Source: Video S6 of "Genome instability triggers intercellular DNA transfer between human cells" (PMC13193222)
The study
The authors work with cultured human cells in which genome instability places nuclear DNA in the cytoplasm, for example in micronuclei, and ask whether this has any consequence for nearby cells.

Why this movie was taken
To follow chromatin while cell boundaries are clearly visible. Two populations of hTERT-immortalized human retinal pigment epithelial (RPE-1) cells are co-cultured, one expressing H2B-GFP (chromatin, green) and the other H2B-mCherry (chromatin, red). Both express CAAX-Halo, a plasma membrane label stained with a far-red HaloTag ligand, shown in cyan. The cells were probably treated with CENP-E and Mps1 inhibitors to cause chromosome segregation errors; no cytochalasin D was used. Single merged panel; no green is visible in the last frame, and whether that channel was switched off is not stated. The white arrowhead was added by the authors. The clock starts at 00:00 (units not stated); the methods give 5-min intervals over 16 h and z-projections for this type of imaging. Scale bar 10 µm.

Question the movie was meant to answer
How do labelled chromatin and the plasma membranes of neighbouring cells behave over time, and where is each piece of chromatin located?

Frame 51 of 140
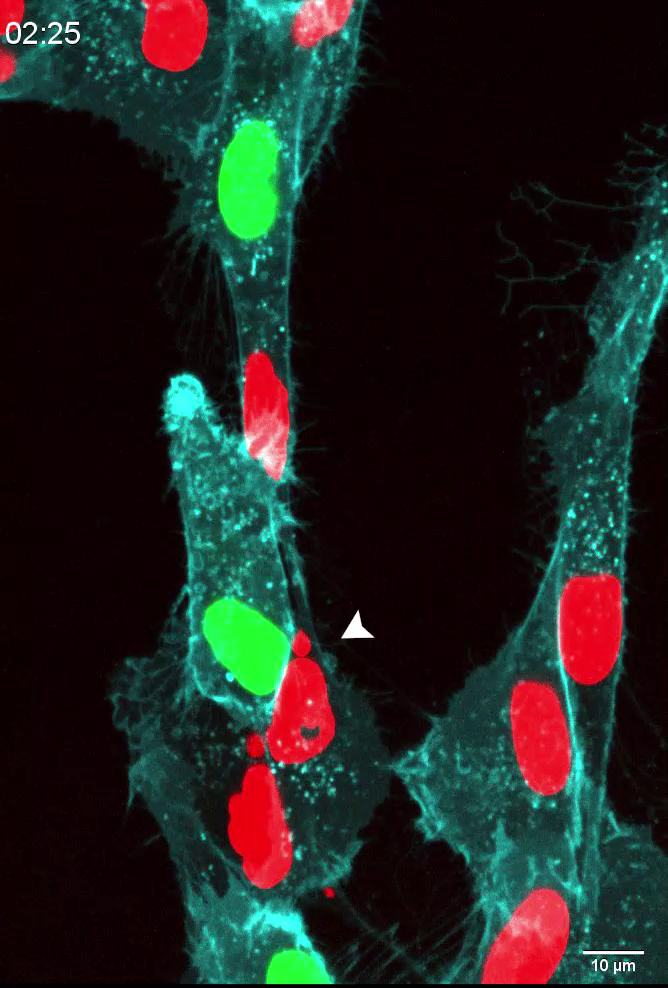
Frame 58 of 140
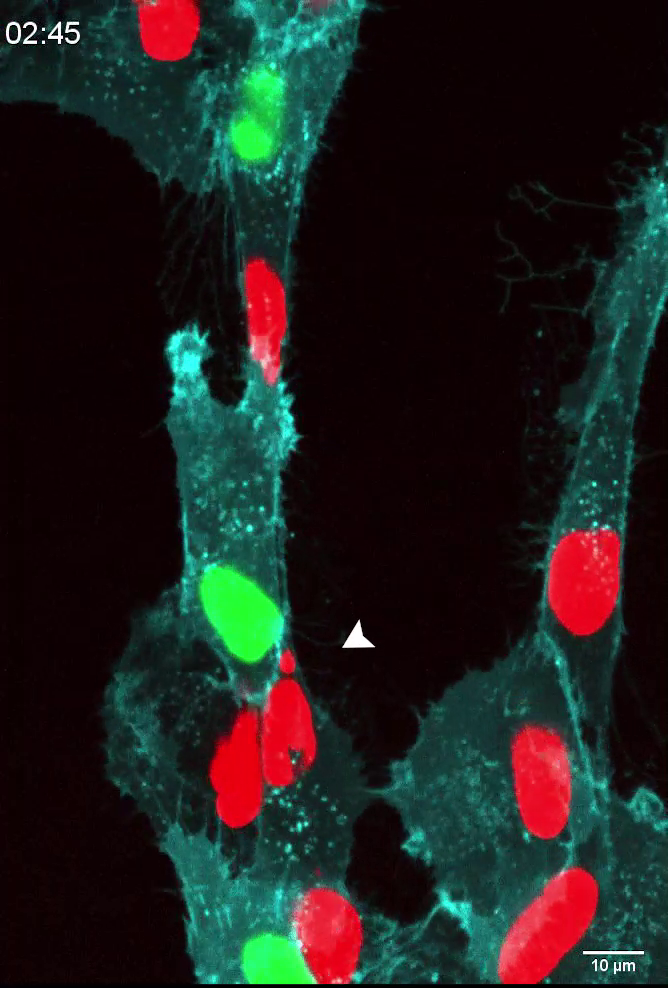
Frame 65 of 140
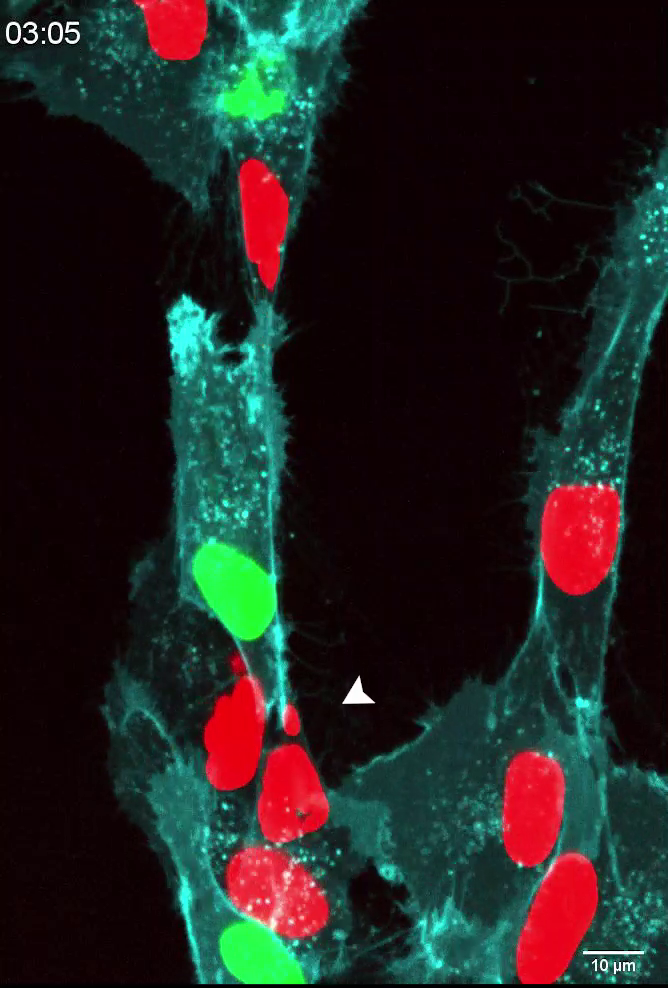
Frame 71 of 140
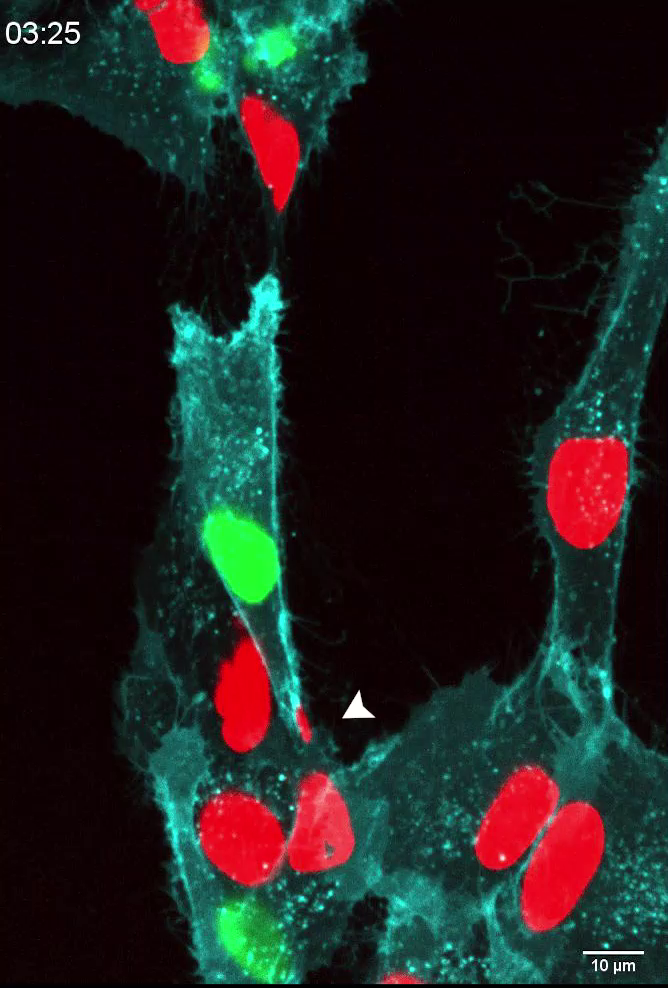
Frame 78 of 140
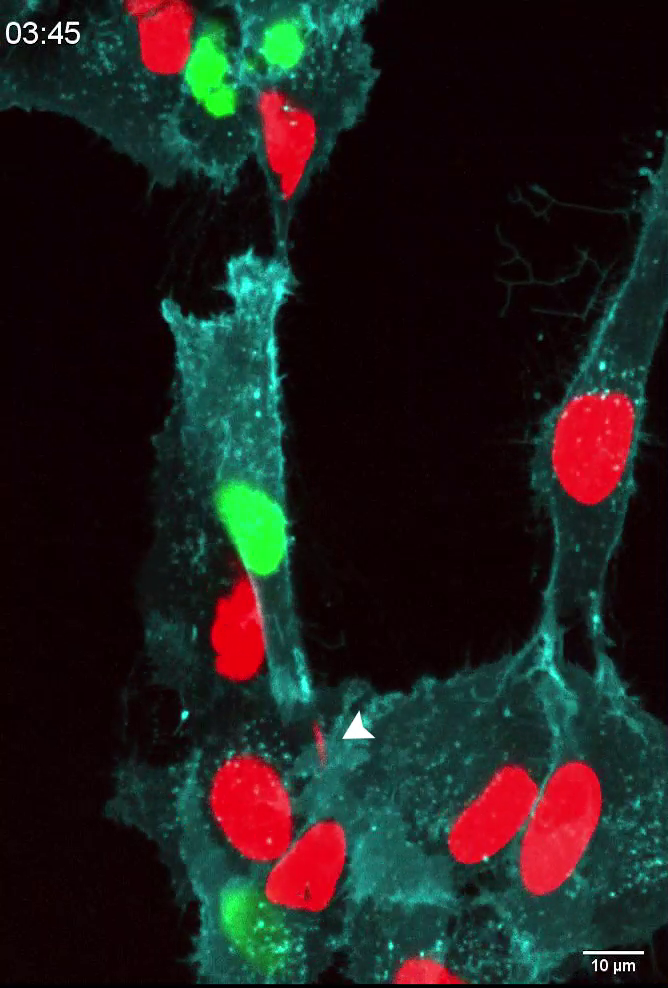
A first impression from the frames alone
A lasting membrane tether between the sister cells may have held and stretched the chromatin. Seen: as the sisters separate by many cell widths, a straight CAAX-rich line runs along the GFP cell's flank. One end meets the corner that a thin strand links to the upper daughter's pointed nucleus (03:15-03:45); the other end meets the H2B-mCherry body, whose long axis follows the line. Known: mis-segregated DNA can delay abscission and leave long intercellular bridges. Inference: the line could be an uncut sister bridge lying against the GFP cell, not only that cell's own edge. The body would then be bridge-derived, its stretching would come from sister separation, and its jump toward the GFP cell by 04:05 could be recoil. This would change who does the pulling.

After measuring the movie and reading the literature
Sister-cell strand beside one DNA transfer event
In one faulty division, a thin membrane strand lay along a neighbouring cell for about 35 minutes with a DNA fragment at its base, but whether it was a true bridge between the sisters, or pulled the fragment, is untested.

The deciding tests, a midbody marker, donor-specific membrane colour, raw z-stack or laser cutting, cannot be run on this file. What follows is one event in one movie.

An H2B-mCherry cell divides beside a GFP cell. Each daughter nucleus has a lobe facing the new septum, and the lower lobe becomes the body marked by the authors. The body therefore comes from chromatin at the division plane, as the first reader suspected.

The straight line is real but is not one unchanging object. In 8 of 8 time points from 02:20 to 02:55 two lines are resolved: the GFP cell's edge and a fainter strand 1.3-3.3 µm outside it, in 11-20 of 20 rows. In 7 of 7 tested time points from 03:00 this falls to 1-5 rows. The outer strand carries a bead just above the red body. It is a candidate division bridge, but its path to the upper sister is hidden by lamella, and a retraction fibre would look similar. Later, one line is continuous with the GFP cell's tail. A thin strand joins the upper nucleus to the GFP corner until at least 03:40.

Who pulls is not settled. From 03:05 to 03:40 the body lengthened from 5.8 to 8.9 µm as the sisters separated from 96 to 121 µm. Its top moved 1.6 µm and its bottom 4.3 µm, both down, although the upper sister rose 13.9 µm. This fits a body held above and drawn out from below, but the distance to the GFP nucleus grew too, and drift reached 1.2 µm.

The jump is not confirmed. Upward movement begins fairly abruptly near 03:50 but continues to 04:20, totalling about 12.5 µm, while the GFP nucleus rises 13.4 µm and the upper sister descends 4.4 µm. Body length was 8.6 µm at 04:05. These favour transport with the GFP cell. Against that, step speeds do not correlate, and from 03:40 to 04:05 the body rose only 4.6 µm against 13.4 µm. Constant sister separation does not exclude recoil after release below. The body is later seen with the GFP cell.

The paper presents Videos S6 and S7 as nanotube transfer; the passages, Figure 1 and Figure S1 do not discuss a sister strand. Long somatic bridges and stretching chromosome bridges are known. The arrangement appeared in 0 of 4 other movies, of which 1 has a membrane label.

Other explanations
(a) Uncut bridge throughout that holds, stretches and recoils (about 20%). For: stretch coincides with sister separation of 96 to 121 µm; upper strand present until at least 03:40; upward movement starts fairly abruptly. Constant sister separation (121-122 µm, 03:40-04:05) does NOT refute recoil, because a body released at its lower end could move up with the sisters still. Against: no resolved second line after 03:00; movement lasts about 30 min; body is still 8.6 µm at 04:05; body top did not rise while the upper sister rose 13.9 µm. Recoil is unsupported, not excluded.
(b) GFP cell edge and tail only; the outer strand is a retraction fibre or the lower daughter's tapering edge (about 25%). For: late line continuous with the GFP tail; upper continuity not traced. Against: separate line with a bead, at the division site.
(c) Projection, compression or focus artefact (about 5%). For: outlines around saturated nuclei are chroma artefacts; dim frames 03:45-03:55. Against: double line at 8 successive time points.

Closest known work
Nearest opened: PMC6997949 (passages): review; somatic intercellular bridges from incomplete cytokinesis can link cells over long distances and resemble nanotubes formed when cells move apart. Left as new: a chromatin piece at the base of such a candidate strand ending in a non-sister cell, in one event, bridge identity unproven.
PMC7347108 (opened, passages): chromosome bridges extend to about 150 µm in interphase and stretch and break by actomyosin force. Differs: continuous chromatin; no third cell in the passages read.
PMC13193222 (opened, passages): the source; same transfer, no sister strand discussed.
Abstracts only: PMC8699595, PMC4855533 (trapped chromatin delays abscission); PMC7994562 (midbody remnants engulfed by non-sister cells); PMC9143920 (nucleic acid transfer by nanotubes).

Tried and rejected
Speed correlation as a test of who moves the body: uninformative, r 0.5 with the upper sister and -0.1 with the GFP nucleus during stretch, 0.13 and about 0 afterwards. Constant sister separation as a refutation of recoil: withdrawn on rechecking, since recoil after release at the lower end would not change it. Stretch against sister separation: both rise together, but so does distance to the GFP nucleus, so it does not identify the puller. First automatic track of the lower daughter jumped to another nucleus; redone with position limits and checked by eye. Continuous chromatin bridge: facing lobes come close but look separate by frame 30.

